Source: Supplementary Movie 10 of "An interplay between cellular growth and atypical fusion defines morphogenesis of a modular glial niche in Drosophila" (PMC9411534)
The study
The authors examine how cortex glia (CG), which form a meshwork around neural stem cells in the Drosophila larval brain, build this network, and whether neighbouring CG units share contents.

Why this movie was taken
It is one of a set of fluorescence loss in photobleaching (FLIP) tests on one clone in a live dissected larval brain. CoinFLP randomly makes CG express cytosolic GFP (green) or cytosolic mCherry (magenta); places with both look whitish or mixed. The chosen GFP clone partly overlaps with mCherry, and the overlap has a higher-GFP and a lower-GFP subzone. Here mCherry is bleached continuously in a small area of the lower-GFP subzone; the bleached spot is not outlined in the frames. The same clone was used for other bleaches, so some areas may already be dimmed. Single view, one plane, 100 frames; printed clock 00:00 to 02:26 (apparently min:s). Scale bar 5 µm.

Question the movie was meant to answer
When mCherry is bleached in one small area, in which regions does each colour change, and where does it not?

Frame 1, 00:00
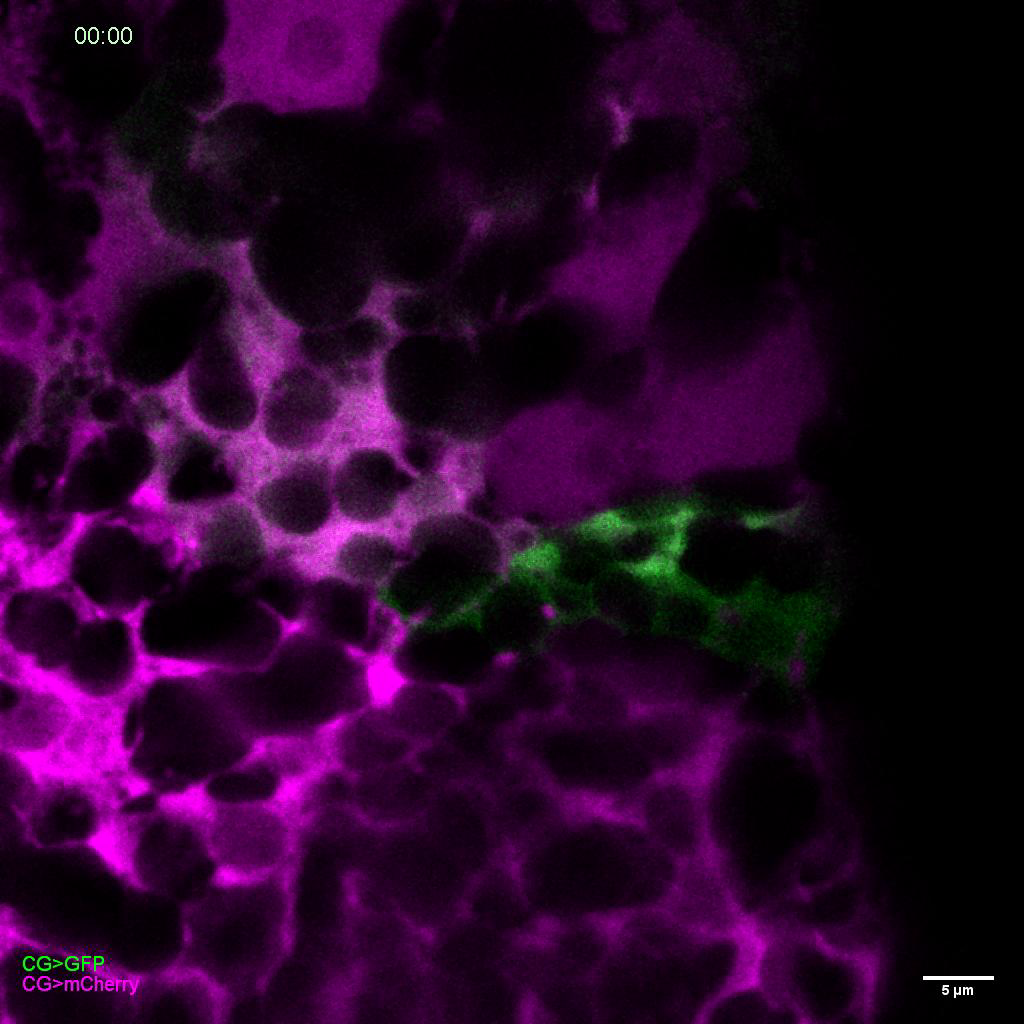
Cortex glia (CG) stretch thin cytoplasm around neural stem cells and their neuronal progeny, forming the chambers of a supportive niche. The unlabelled rounded gaps here are probably those enwrapped cells. CoinFLP normally commits a cell to one reporter, so GFP and mCherry in the same territory suggest that CG units of different origin have joined their cytoplasm. Two other explanations are possible: closely interleaved processes too thin to resolve, or a polyploid glial cell that carries both choices.

FLIP can help separate these. Both reporters are cytosolic and should diffuse wherever cytoplasm is continuous. Repeatedly bleaching mCherry at one spot should therefore drain connected glia, while membrane-separated neighbours keep theirs. GFP, not being targeted, should stay and mark the clone's extent.

At the start, the mesh among the rounded cells left of centre contains mCherry with weaker GFP, consistent with the lower-GFP overlap. Toward the tissue edge, a strip is rich in GFP with little mCherry, possibly reduced by earlier bleaching. Next to the overlap, mCherry-only glia are very bright on the deeper, lower side and dimmer but uniform on the other. These steps suggest separate cytoplasmic pools, but one still frame cannot show which are connected.

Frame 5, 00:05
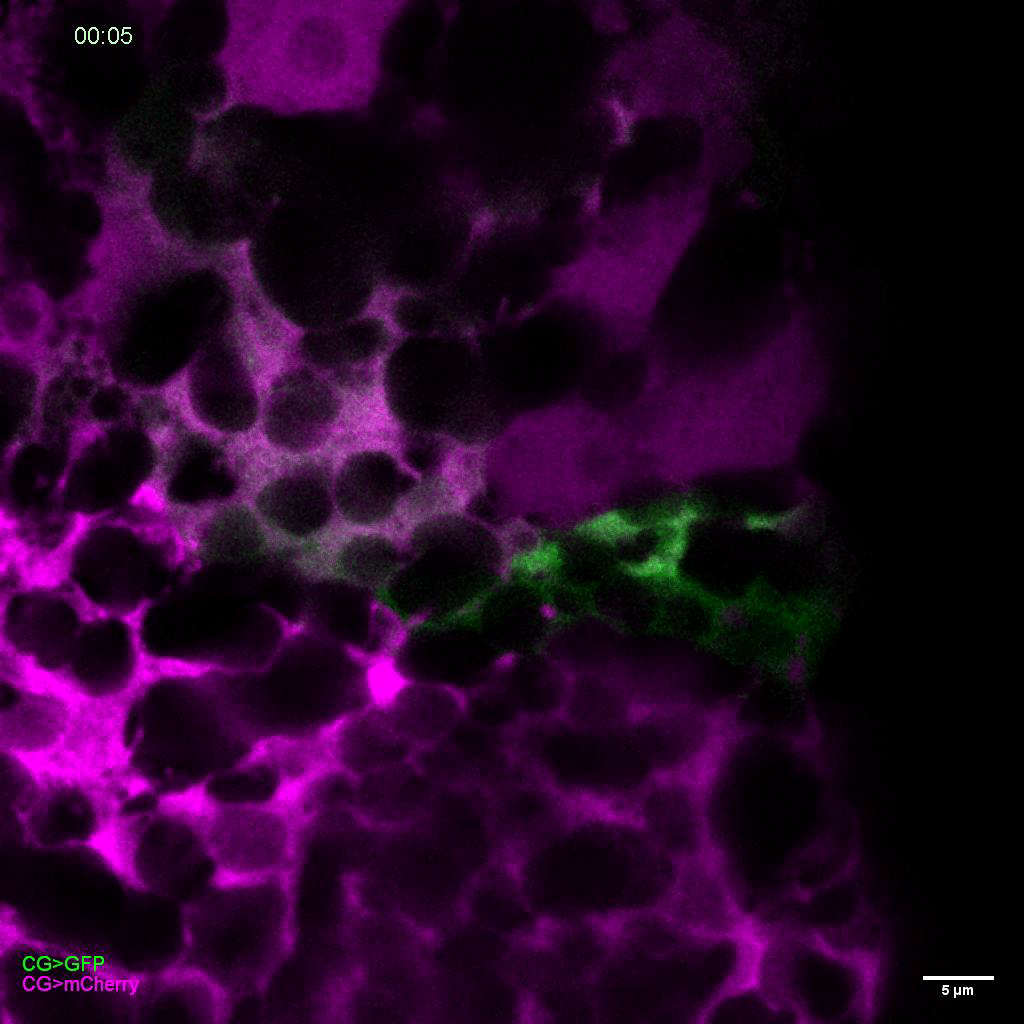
Part of the overlap glia is already losing mCherry, which points to the bleaching spot probably lying in the mesh along its border with the very bright mCherry glia. Most of the local drop comes within the first second or two, and by 00:05 mCherry there has fallen by more than half, to about the level of the GFP. This steep early loss is probably direct photobleaching and does not yet prove exchange.

Farther into the same mesh, mCherry dims more modestly by 00:05, by about a fifth at 6 to 8 µm and a tenth at 10 µm, leaving a gradient that rises away from the depleted border. That fits mobile mCherry diffusing toward the bleaching site through narrow, winding cytoplasm, with bleached molecules mixing back.

The main body of the very bright mCherry glia shows no comparable loss, nor do the dimmer mCherry-only glia on the other side, which supports membrane separation. The thin mCherry-only processes just across the depleted border do dim at once, by about a quarter, probably because the bleaching light also catches them directly. GFP shows no clear change in the depleted mesh or the GFP-rich strip, so the glial cytoplasm itself has not withdrawn.

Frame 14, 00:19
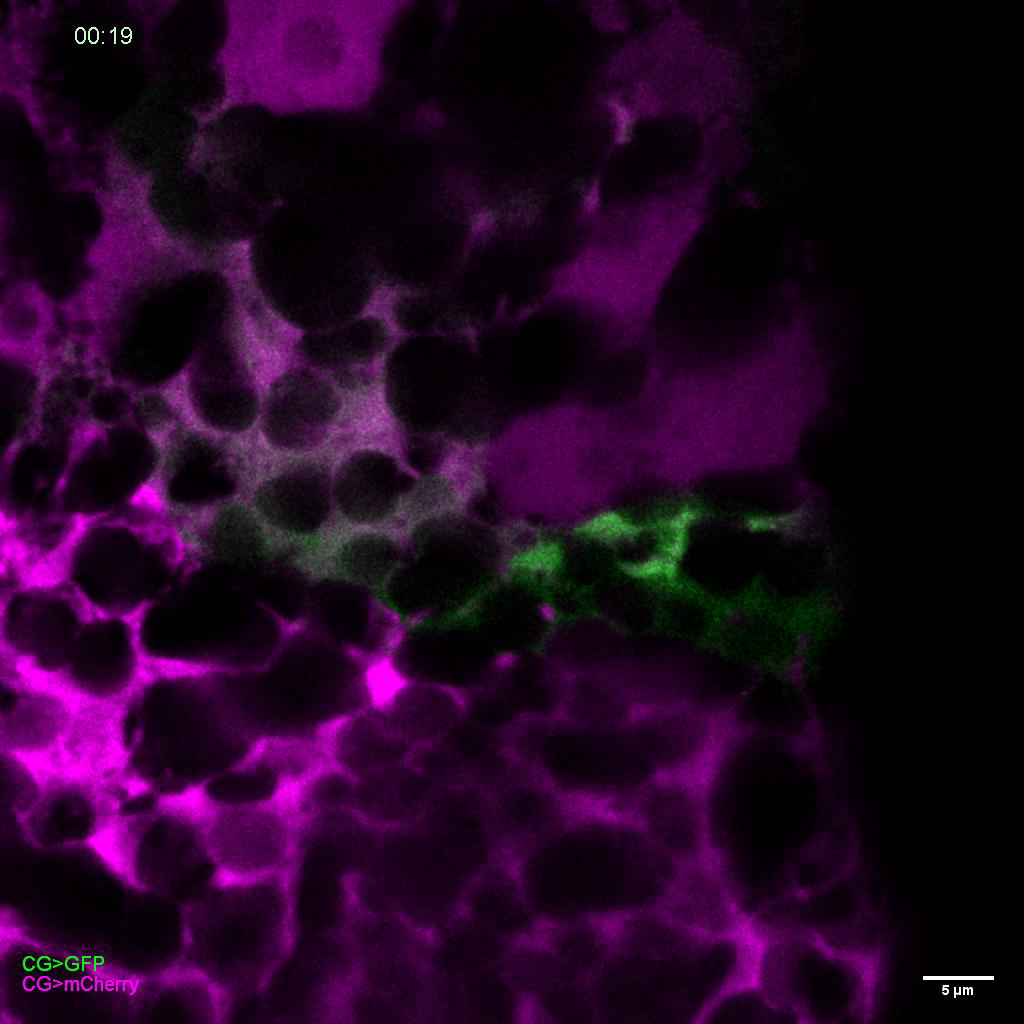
The overlap glia keep losing mCherry, now as a spreading drain rather than the steep drop of the first seconds. Between 00:05 and 00:19 the loss deepens steadily through the mesh and reaches glial cytoplasm roughly 10 to 15 µm from the depleted border, while the gradient persists, with more mCherry farther away. This delayed, distant loss is stronger evidence for exchange than the initial drop: mCherry is probably diffusing through continuous cytoplasm to the bleaching spot, slowed by the winding paths between enwrapped cells.

The dimmer mCherry-only glia that directly abut the mesh stay uniform and unchanged, so imaging-related bleaching cannot explain the loss, and their sharp border fits an intact membrane blocking exchange. The very bright glia behave differently at their edge: thin processes just across the depleted border go on dimming, while the main body loses only a few per cent. These glia contain almost no GFP although GFP fills the mesh beside them, so their edge is more likely being bleached directly than drained through an open connection.

GFP holds steady in the mesh, which therefore shifts toward GFP. The GFP-rich strip keeps its small mCherry content, a first hint that it is not emptying along with the mesh.

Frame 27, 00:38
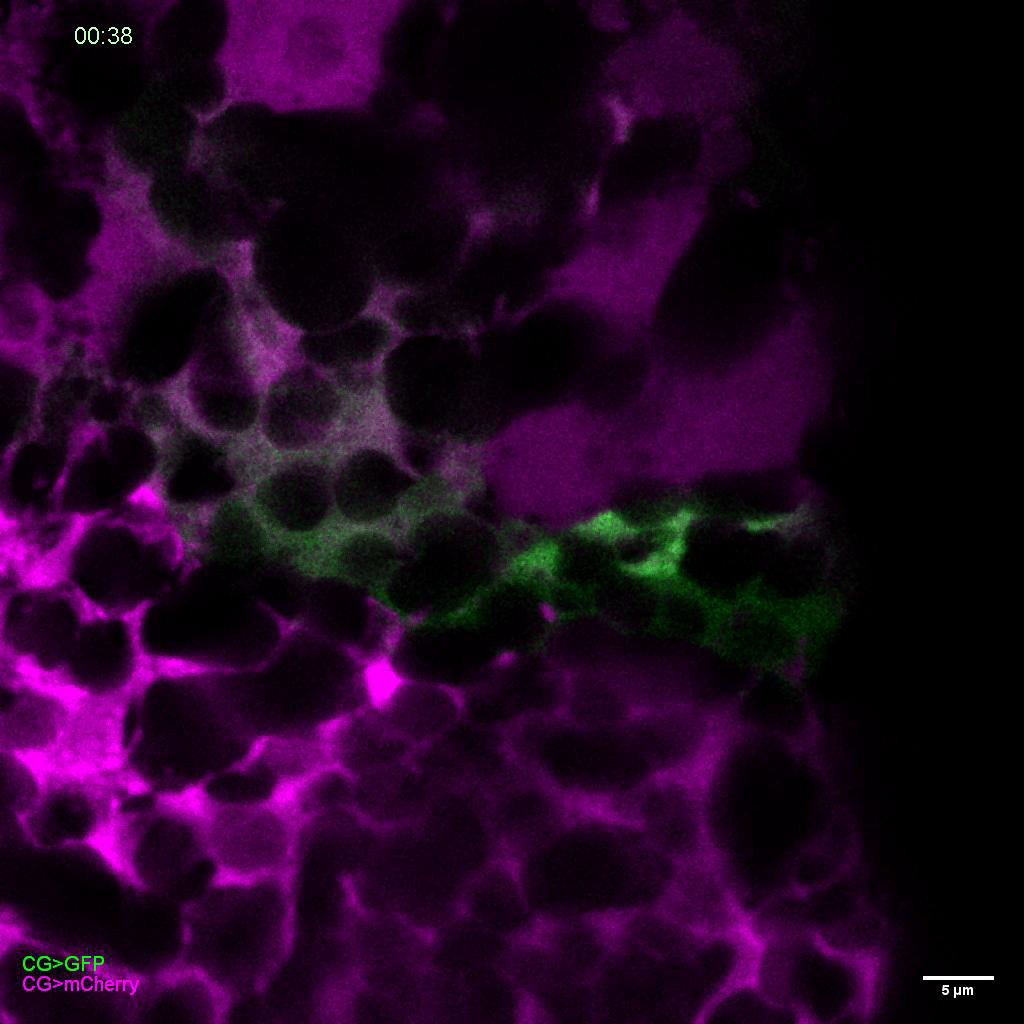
The overlap glia are still draining mCherry, with no new step. Between 00:19 and 00:38 the mesh around the small enwrapped cells loses about a quarter of what was left, and its GFP-dominant zone extends a little deeper from the depleted border, while the farther cytoplasm keeps more mCherry. The GFP-bearing cytoplasm among the clustered small inclusions at the mesh's far flank, about 20 µm away, now dims as well. Free cytosolic protein would probably even out over 10 to 15 µm within several seconds, so a gradient lasting this long suggests that a continuing sink is being fed through narrow cytoplasmic passages by a shrinking distant reserve.

The abutting dimmer mCherry-only glia show no matching decline, which still favours a separate cytoplasmic pool there. The main body of the very bright glia has also slipped by a few per cent since 00:19, and its thin processes beside the depleted border by more. This could be stray bleaching light at that edge followed by mixing inside those glia, or a slow leak into the mesh.

GFP persists in the mesh. The GFP-rich strip shows only slight changes at its inner end, where both reporters fall together, probably from small focal shifts. This supports exchange within the overlap, but cannot by itself show that fusion created it.

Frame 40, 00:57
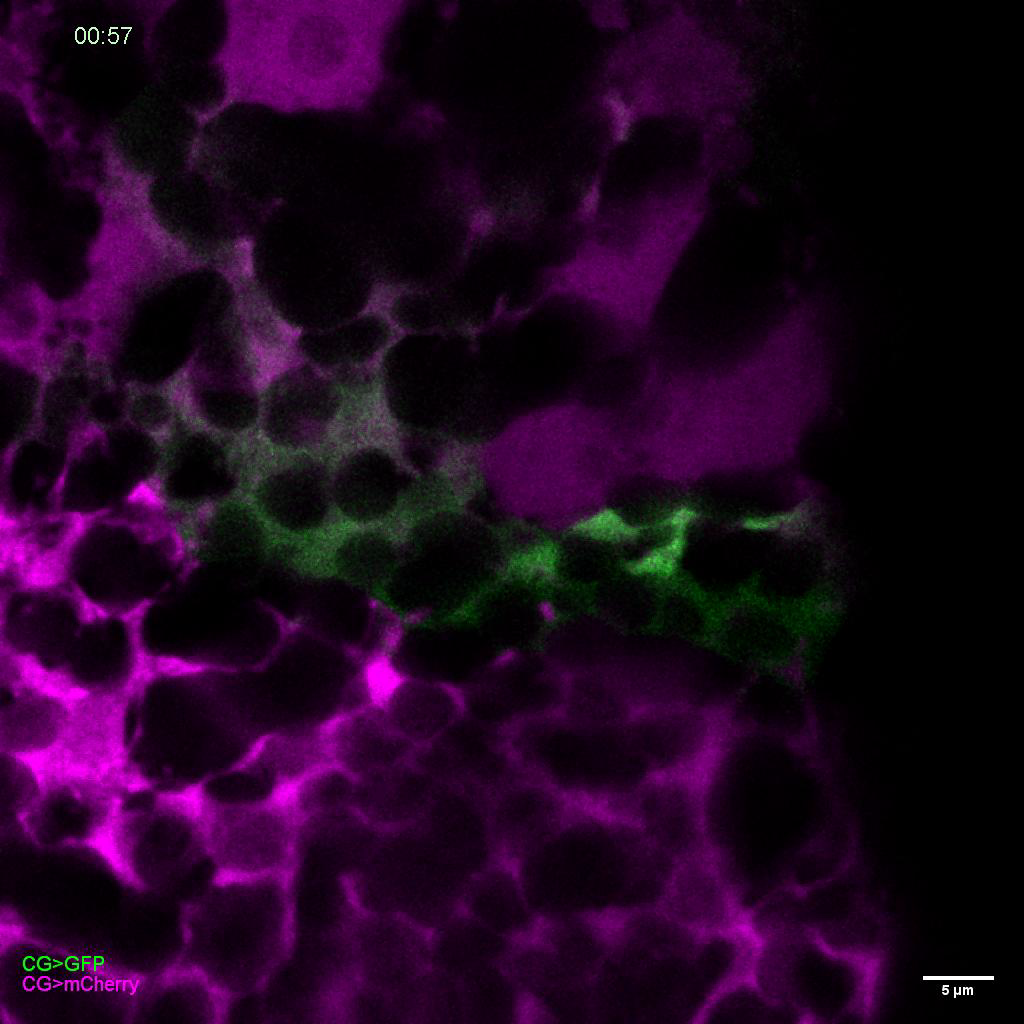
The overlap glia are still feeding mCherry into the bleaching sink, and the drain now shows more clearly in cytoplasm farther from the depleted border. Between 00:38 and 00:57 the mesh around the small enwrapped cells loses about a fifth of its remaining mCherry and shifts gradually from mixed toward GFP-dominant, with no sudden step. The narrower cytoplasm beyond it, between the larger enwrapped cells, also dims, though part of that is focal because its GFP falls slightly too, and it still holds more mCherry. The persistent gradient fits a distant reserve that reaches the sink only through restricted passages, though a partial barrier within the mesh could also slow it.

The very bright mCherry glia include a broad, less intense patch about 20 µm from the sink, where saturation cannot hide a loss, and this patch is fading: it is now about 14% below its starting level. The dimmer mCherry-only glia abutting the mesh have lost only about 3%, so general imaging bleaching is too weak to explain it. The late, gradual onset fits a pool whose edge is being bleached and which then mixes internally. A slow leak into the mesh would look similar, but the near absence of GFP in these glia argues against a long-standing open connection.

GFP persists in both the mesh and the GFP-rich strip, so the glial cytoplasm remains in place while its mCherry is depleted.

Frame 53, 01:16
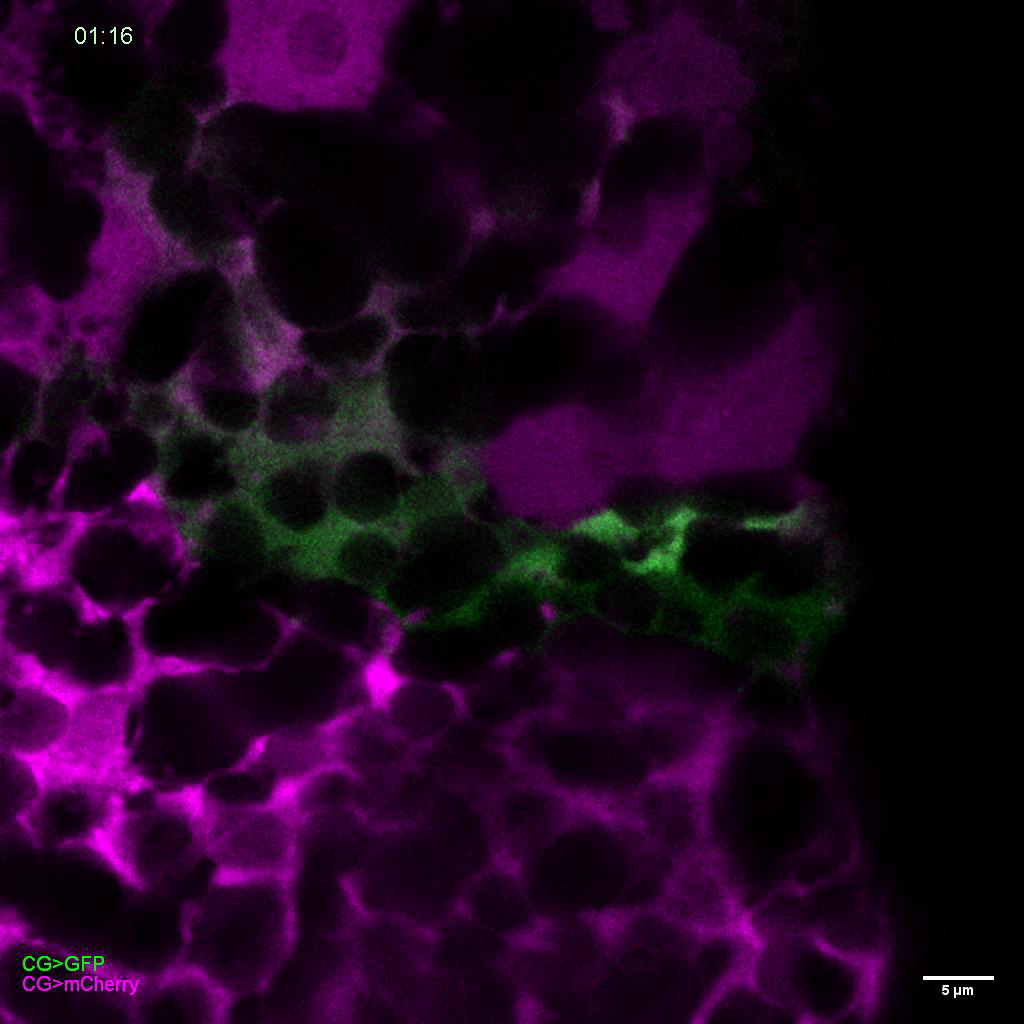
The overlap glia keep draining at a falling pace, as expected when the flow depends on how much mCherry is left. From 00:57 to 01:16 the mesh around the small enwrapped cells loses about another fifth of its remaining mCherry and becomes more clearly GFP-dominant. The narrower cytoplasm between the larger enwrapped cells loses less than half that fraction and still holds mCherry mixed with GFP, so it probably reaches the sink through restricted passages or past a partial barrier. Some new reporter synthesis is possible but probably too slow to matter over seconds.

The mCherry-rich glia flanking the far end of the mesh show no loss; they brighten slightly, probably through a focal shift. They could be a large, weakly connected reserve or a separate pool, and this interval does not distinguish these.

The very bright glia beside the depleted border continue to fade slowly, their less intense patch by about 6%, several times faster than the dimmer mCherry-only glia abutting the mesh, which hold almost steady. Separation therefore remains the simplest reading on the dimmer side. On the very bright side, continued bleaching at the edge and a slow leak both remain open. GFP persists throughout the clone.

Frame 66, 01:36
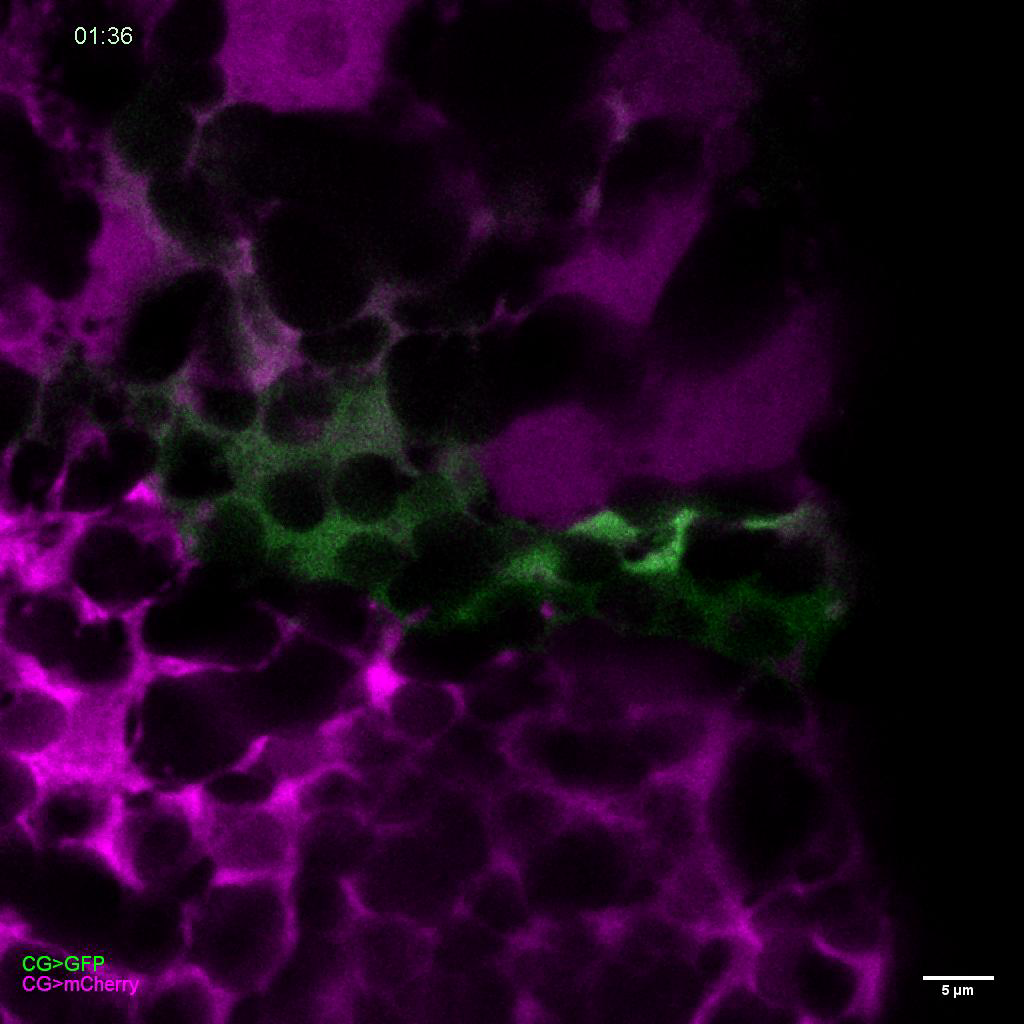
The overlap glia are still draining. From 01:16 to 01:36 the mesh around the small enwrapped cells loses about 16% of its remaining mCherry, an absolute change now small enough to be easy to miss by eye, while the narrower cytoplasm between the larger enwrapped cells loses about 8% and stays mixed. A nearly constant fractional loss in each interval is what a well-mixed pool emptying into a steady sink would show, with a time constant of roughly 45 s in the mesh. The slower decline farther away suggests tight passages or a partly isolated compartment, so exchange within the overlap looks real but uneven.

The dimmer mCherry-only glia abutting the mesh show no loss beyond a per cent, so after more than a minute and a half beside a depleted neighbour any leak across that border must be far slower than exchange within the mesh. The very bright glia, including their less intense patch, have fallen by about a fifth since the start, most strongly near the depleted border, so their isolation cannot be argued from stable mCherry. Their lack of GFP is the better evidence for a closed membrane.

GFP persists in the mesh and the GFP-rich strip, and the strip also keeps its mCherry, so it does not share the mesh's drain.

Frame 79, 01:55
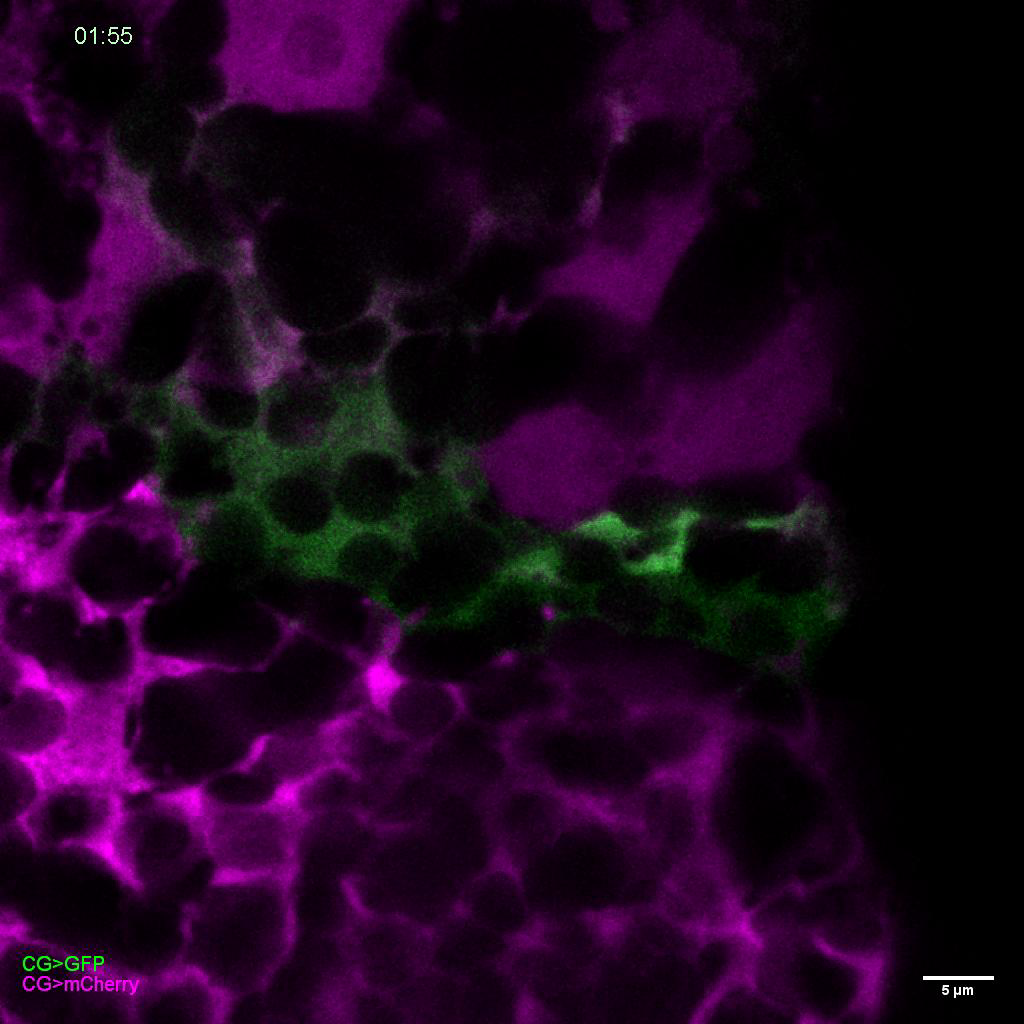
The overlap glia go on losing mCherry toward the sink at about the same fractional rate. From 01:36 to 01:55 the mesh around the small enwrapped cells loses about another 17% of what remains and looks plainly GFP-dominant. The mixed cytoplasm between the larger enwrapped cells loses about 9%, partly because a slight focal shift also lowers its GFP. The gradient therefore persists, consistent with a reserve that is only weakly coupled to the sink.

The dimmer mCherry-only glia still hold their signal right up to the depleted mesh. The very bright glia keep a strong signal but continue their slow decline, which is steepest in the part nearest the mesh.

GFP also remains, and stays brighter in the GFP-rich strip than in the mesh. Untargeted cytosolic GFP should even out across open cytoplasm, so this lasting step hints at restricted exchange between the two subzones, although differences in cytoplasmic thickness within the optical plane could also produce it. The strip's mCherry points the same way: it was low from the start but has not fallen, so that the strip is now richer in mCherry than the mesh beside it, close to the bleaching site.

